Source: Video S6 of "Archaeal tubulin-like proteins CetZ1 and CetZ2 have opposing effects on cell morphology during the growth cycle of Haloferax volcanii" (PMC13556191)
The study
The authors use gene deletion, overproduction, point mutants and fluorescent tagging to ask what CetZ2, a tubulin-superfamily cytoskeletal protein, does during the growth cycle of this shape-changing archaeon, and how it relates to its paralog CetZ1.

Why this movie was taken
It tests the role of the CetZ2 GTPase active site. Cells of the wild-type background (own cetZ1 and cetZ2 intact) carry a plasmid overproducing CetZ2.E212A, a point mutant expected to lack GTPase activity, fused to the fluorescent protein mTurquoise2 (blue; reports where the mutant protein is). The label reads 96 h, meaning 96 h of culture, which the authors call mid-stationary phase. Single panel, fluorescence only, live cells on an agarose pad at 37°C. Images are 1 min apart for 30 min; the printed clock (hours:minutes) runs 00:00 to 00:30. The scale bar length is not given in the available text.

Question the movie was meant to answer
How is the mutant CetZ2 distributed within the cells, and does that distribution change over 30 min?

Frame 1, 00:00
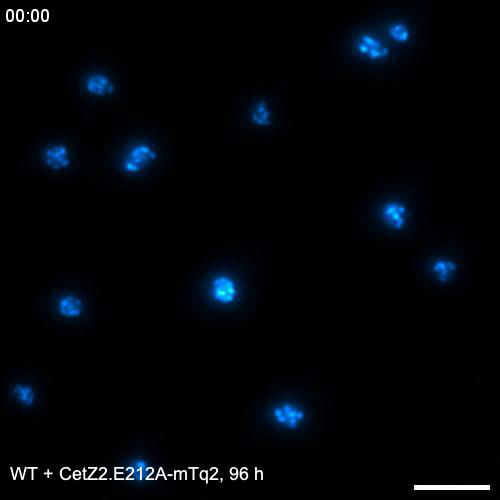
*Haloferax volcanii* is a salt-loving archaeon that switches between flat, plate-like cells and motile rods. Its CetZ proteins belong to the tubulin/FtsZ superfamily, whose members generally bind GTP, join end to end and complete the GTPase site where one subunit meets the next. Hydrolysis there weakens the contact, so polymers can come apart and subunits recycle. E212A should remove the catalytic residue while sparing GTP binding, so assemblies, once formed, would be expected to turn over slowly; the equivalent CetZ1 mutant in earlier work formed abnormally stable structures. The movie asks whether that holds for CetZ2 in stationary-phase cells, which also contain native CetZ1 and CetZ2.

At the start, the mutant protein is already concentrated in multiple foci in nearly every one of the dozen or so cells. Some cells hold separate spots, and others have spots merging into short, curved patches, with weaker signal between them. This suggests that CetZ2.E212A assembles or clusters at many sites, probably at the envelope, although the membrane is not marked and cell shape cannot be read directly. Total signal varies between cells, perhaps reflecting uneven expression. One frame cannot separate stable polymers from exchanging clusters or overproduction aggregates; whether the foci persist or move will help.

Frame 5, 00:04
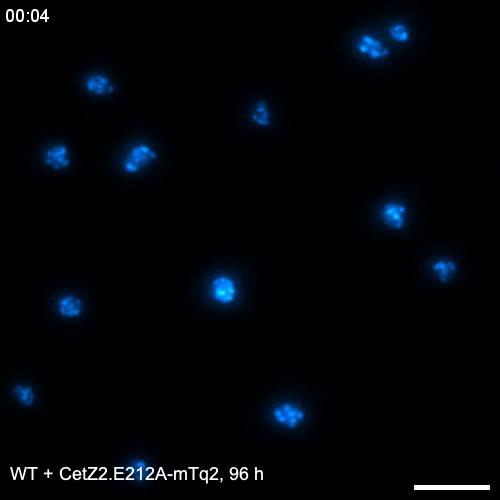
The CetZ2.E212A assemblies stay largely where they were for four minutes. Nearly every cell keeps its own arrangement of foci: the elongated cell retains its curved patch and the strong spot at its opposite end, and the multi-lobed cells keep the same cluster layout. Slight changes in how sharply neighbouring spots separate are too small to call remodelling.

This persistence argues against clusters drifting freely through the cytoplasm, which would probably rearrange within a minute in cells this small. The foci are more likely anchored, perhaps at the envelope, or held in large, slow-moving assemblies. That fits polymers unable to hydrolyse GTP, but inert aggregates would look the same, and subunits could still exchange within a stationary focus. Without wild-type CetZ2 for comparison, the stability cannot yet be assigned to the mutation. The brightest cell dims slightly without losing its pattern, more probably from bleaching than disassembly.

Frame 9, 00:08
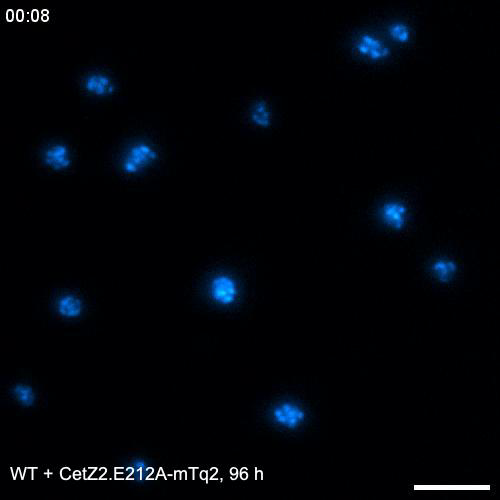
The CetZ2.E212A assemblies have now held their positions for eight minutes, with no convincing appearance, loss, fusion or travel of a focus. The elongated cell keeps its curved patch and opposite-end spot, and the small triangular cell keeps its foci around a dimmer centre. The cells also neither move nor visibly change outline, so their contents are not being reshaped by growth or division.

The one candidate for local change is the brightest cell, where the dominant inner focus stands out less and spots near one edge look more distinct. That could be limited redistribution of protein between neighbouring assemblies, but a slight change in focal depth or bleaching would look similar, and the overall layout survives.

Signal falls slightly in several cells without a matching rise in diffuse protein between foci, which favours bleaching over disassembly. Longer persistence makes slow-turnover structures more plausible, but still does not separate ordered polymers from aggregates.

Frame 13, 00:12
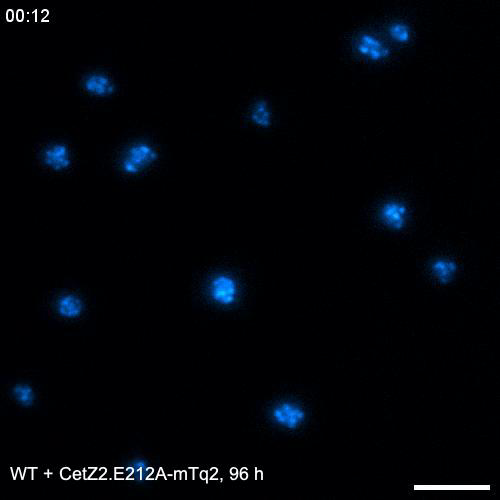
The CetZ2.E212A assemblies stay in place through twelve minutes, and each cell still has its own pattern of foci. In the brightest cell, the contrast between inner and edge spots varies from minute to minute without progressing, so the local redistribution I raised earlier now looks more like focus or noise. The slightly dimmer middle of the elongated cell is equally small, and its curved patch and opposite-end spot remain.

Closely spaced foci have not visibly merged or rounded up, nor has one grown at a neighbour's expense. Fluid condensates in contact would often coalesce over minutes, so this favours solid-like or separately anchored assemblies. Nor do the foci travel, as treadmilling FtsZ filaments do in dividing bacteria; that would fit blocked GTP hydrolysis, although minute-spaced images could miss rapid subunit exchange within a fixed focus. Stable polymers and inert aggregates both remain possible.

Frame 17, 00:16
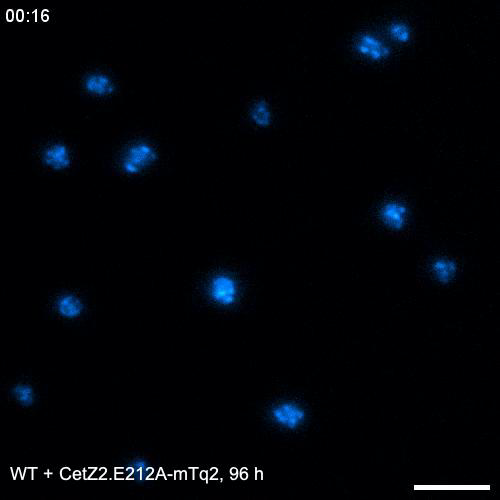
The CetZ2.E212A assemblies still show no resolvable turnover or movement at sixteen minutes. The elongated cell keeps its strong spots at opposite ends, and the multi-lobed cells keep their cluster layouts. Signal has faded and single frames look grainier, but allowing for noise the foci stand out from the signal between them as much as at the start, so there is no sign of general disassembly. Bleaching explains the fading best.

A quiescent stationary-phase interior could also hold assemblies still. The idea that the cytoplasm of dormant bacteria stiffens is itself debated: in two-day stationary *E. coli*, ribosomes and RNA polymerase diffuse on average faster than in growth (PMC7298701). The closer test is wild-type CetZ2 at the same culture age. In companion movies of wild-type cells at 96 h, CetZ2 foci and patches rearrange within minutes: patterns eight minutes apart correlate at only about 0.6-0.8 within a cell, against about 0.97 here. A generally frozen interior at 96 h is therefore a poor explanation, and loss of GTPase activity becomes the likelier one, although aggregation specific to the mutant would look the same.

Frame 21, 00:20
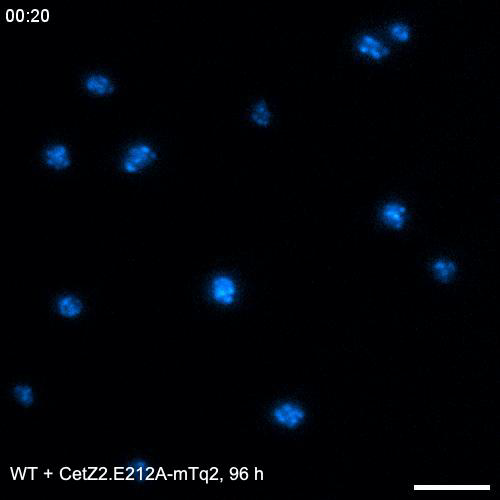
The CetZ2.E212A assemblies remain fixed at twenty minutes, with no resolvable focus gained, lost or moved in any cell. The elongated cell keeps its spots at opposite ends, and the larger cell of the close pair keeps its separate lobes. Over the cells as a group, foci stand out from the signal between them about as much as they did at sixteen minutes, so there is still no clear sign of protein leaking out of the foci.

These cells also contain native CetZ1 and CetZ2, and CetZ1 matters for this pattern. In a companion movie of cells lacking *cetZ1*, the same mutant protein is mostly diffuse, with only an occasional bright bar or spot, so the many separate foci here depend on CetZ1 directly or indirectly. Native CetZ2 could also join the structures. In FtsZ, the catalytic residue of one subunit acts on GTP held by its neighbour (PMC8936486), so a mixed CetZ2 polymer might keep some working contacts. The overproduced mutant could outnumber native subunits and leave few such contacts, but only the tagged protein is visible here, so co-assembly is a guess.

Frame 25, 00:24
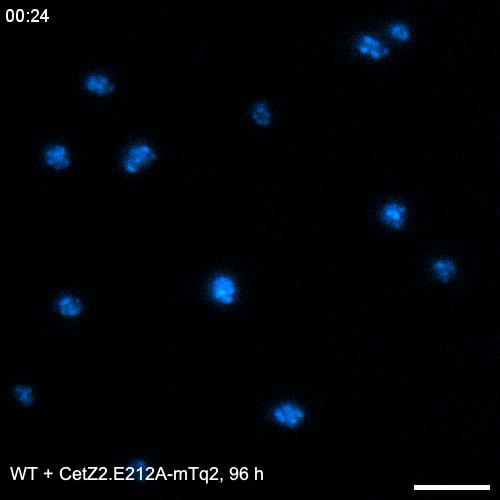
The CetZ2.E212A assemblies are still in place at twenty-four minutes, with no focus convincingly gained, lost or moved. The elongated cell keeps its end spots, although they stand out a little less from its middle, and the small spot at the edge of one rounded cell is fainter. Within the cell bodies, foci now have slightly less contrast in several cells, while others, including the larger cell of the close pair, keep theirs. Uneven focus and a fading, noisier signal could produce this; a little release of subunits is not excluded.

The cells also keep many foci rather than gathering the protein into one or two. In bacteria, aggregating protein often collects at the poles because the nucleoid excludes it (PMC4123723), so this scattered pattern leans slightly toward assembly at many separate sites. It does not exclude aggregates: small ones could be held at the envelope or by the nucleoid, neither of which is labelled here. Fluorescence recovery after photobleaching would test whether subunits still exchange within these fixed foci.

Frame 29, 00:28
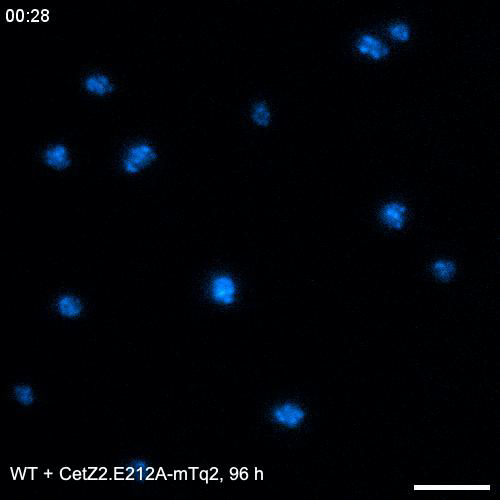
The CetZ2.E212A assemblies remain in place at twenty-eight minutes, and no focus has clearly formed, split, moved or vanished. The elongated cell keeps its end spots and the dimmer gap beside one of them, but the spots stand out less from its middle than earlier. This small loss continues from twenty-four minutes in several cells and not in others, so it is probably uneven focus and failing signal, with slow subunit release as a less likely alternative.

Each cell differs from its neighbours yet barely changes itself, so these patterns were probably set before imaging, during the long culture. Nor does the protein shift between cell ends, as MinD4 is known to do in *H. volcanii* (PMC11621097). Wild-type CetZ2 does rearrange at 96 h in companion movies, so culture age alone does not explain the stillness. Loss of GTPase activity is the likelier cause, but it is not the only way to stop CetZ2: with its GTPase intact, the protein is also nearly static at 72 and 120 h in companion movies, and at 96 h in cells lacking *cetZ1* or co-producing the CetZ1 GTPase mutant. Movement may therefore need CetZ1 as well as CetZ2's own GTPase.

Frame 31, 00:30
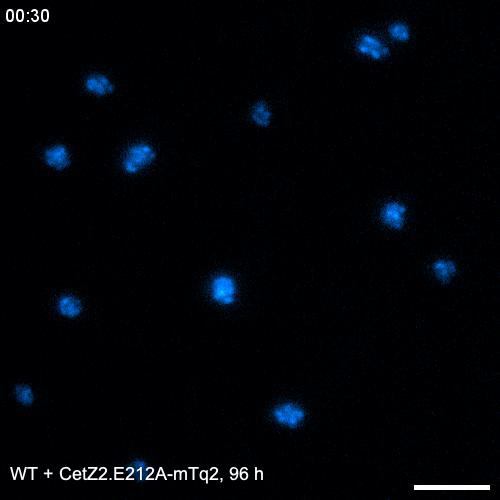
The CetZ2.E212A assemblies end the half hour at the sites where they began, with several foci or patches per cell and none convincingly gained, lost or moved in these last two minutes. The elongated cell still has its end spots, though in lower relief, and the larger cell of the close pair still shows its separate lobes at sites they already occupied. Signal in the cells has fallen by about a fifth over the half hour, most likely through bleaching.

The movie therefore answers its question at the scale it can resolve: the mutant protein is clustered, and its layout is stable for 30 min. Patterns sixteen minutes apart still correlate at about 0.95 within a cell, whereas wild-type CetZ2 at 96 h in companion movies falls to about 0.3-0.65. The GTPase mutation, rather than general stationary-phase quiescence, is thus the likely reason for the stillness. Probably the mutant forms contacts that seldom break because GTP is not hydrolysed, but neither hydrolysis nor subunit exchange is measured here, and mutant-specific aggregation still needs excluding. Filament growth or sliding below the resolution limit would be missed.

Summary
CetZ2 belongs to the tubulin/FtsZ superfamily, whose members generally bind GTP, assemble end to end and hydrolyse GTP at the contact between subunits, which lets polymers come apart. E212A should block that last step, so assemblies would be expected to persist. At 00:00 the overproduced mutant is already concentrated in several foci or short patches in nearly every stationary-phase cell, so it assembled before imaging. From 00:00 to 00:30 each cell keeps its own arrangement, including the elongated cell's end spots and the lobes of the larger cell in the close pair, with no clear fusion, travel or loss of foci. Signal in the cells falls by about a fifth, probably through bleaching. Foci keep their contrast until about 00:20; after that they stand out roughly a tenth less within the cell bodies, unevenly between cells. No cell visibly moves, grows or divides.

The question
CetZ2.E212A is distributed unevenly, in multiple foci and patches per cell, and that layout does not change over 30 min. Patterns eight minutes apart correlate at about 0.97 within a cell and sixteen minutes apart at about 0.95. In companion movies of wild-type cells at the same culture age, wild-type CetZ2 rearranges within minutes, falling to about 0.6-0.8 and 0.3-0.65. The mutant's stability is therefore not simply a property of 96 h cells and fits a need for GTP hydrolysis. The movie does not measure hydrolysis or subunit exchange, cannot follow every small focus late on, and does not exclude mutant-specific aggregation.

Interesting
1. Native CetZ1 shapes this pattern. In companion 96 h movies of cells lacking *cetZ1*, the mutant is mostly diffuse with an occasional bar or spot, while wild-type CetZ2 forms foci that hardly move. CetZ2 movement may need CetZ1 as well as its own GTPase, since wild-type CetZ2 is also nearly static when the CetZ1 GTPase mutant is co-produced. Confidence is moderate; two-colour imaging of both proteins would test whether they share structures.

2. Wild-type CetZ2 rearranges at 96 h but is nearly static at 72 and 120 h in a companion movie, so its dynamics depend on culture age. The mutant's stillness is informative mainly because 96 h is when the wild-type protein moves. Confidence is moderate, as each age is one field; imaging E212A and wild-type CetZ2 side by side through the growth cycle would test it. Earlier work found that overproducing a CetZ2 GTPase mutant blocks rod development and motility (reviewed in PMC9856176), so static assemblies may interfere with CetZ function.

3. Some smaller cells have foci around a dimmer centre, notably the triangular cell at 00:00 and 00:08. The protein could be held at the envelope or excluded by the nucleoid. Confidence is low to moderate; membrane and DNA dyes with three-dimensional super-resolution imaging would distinguish these.

4. The late loss of focus contrast is small and uneven, and it is not seen when the measurement includes the cell edges, so confidence that it is biological is low. Refocused images, fixed-cell bleaching controls and photobleaching recovery of single foci would test for slow loss of subunits.

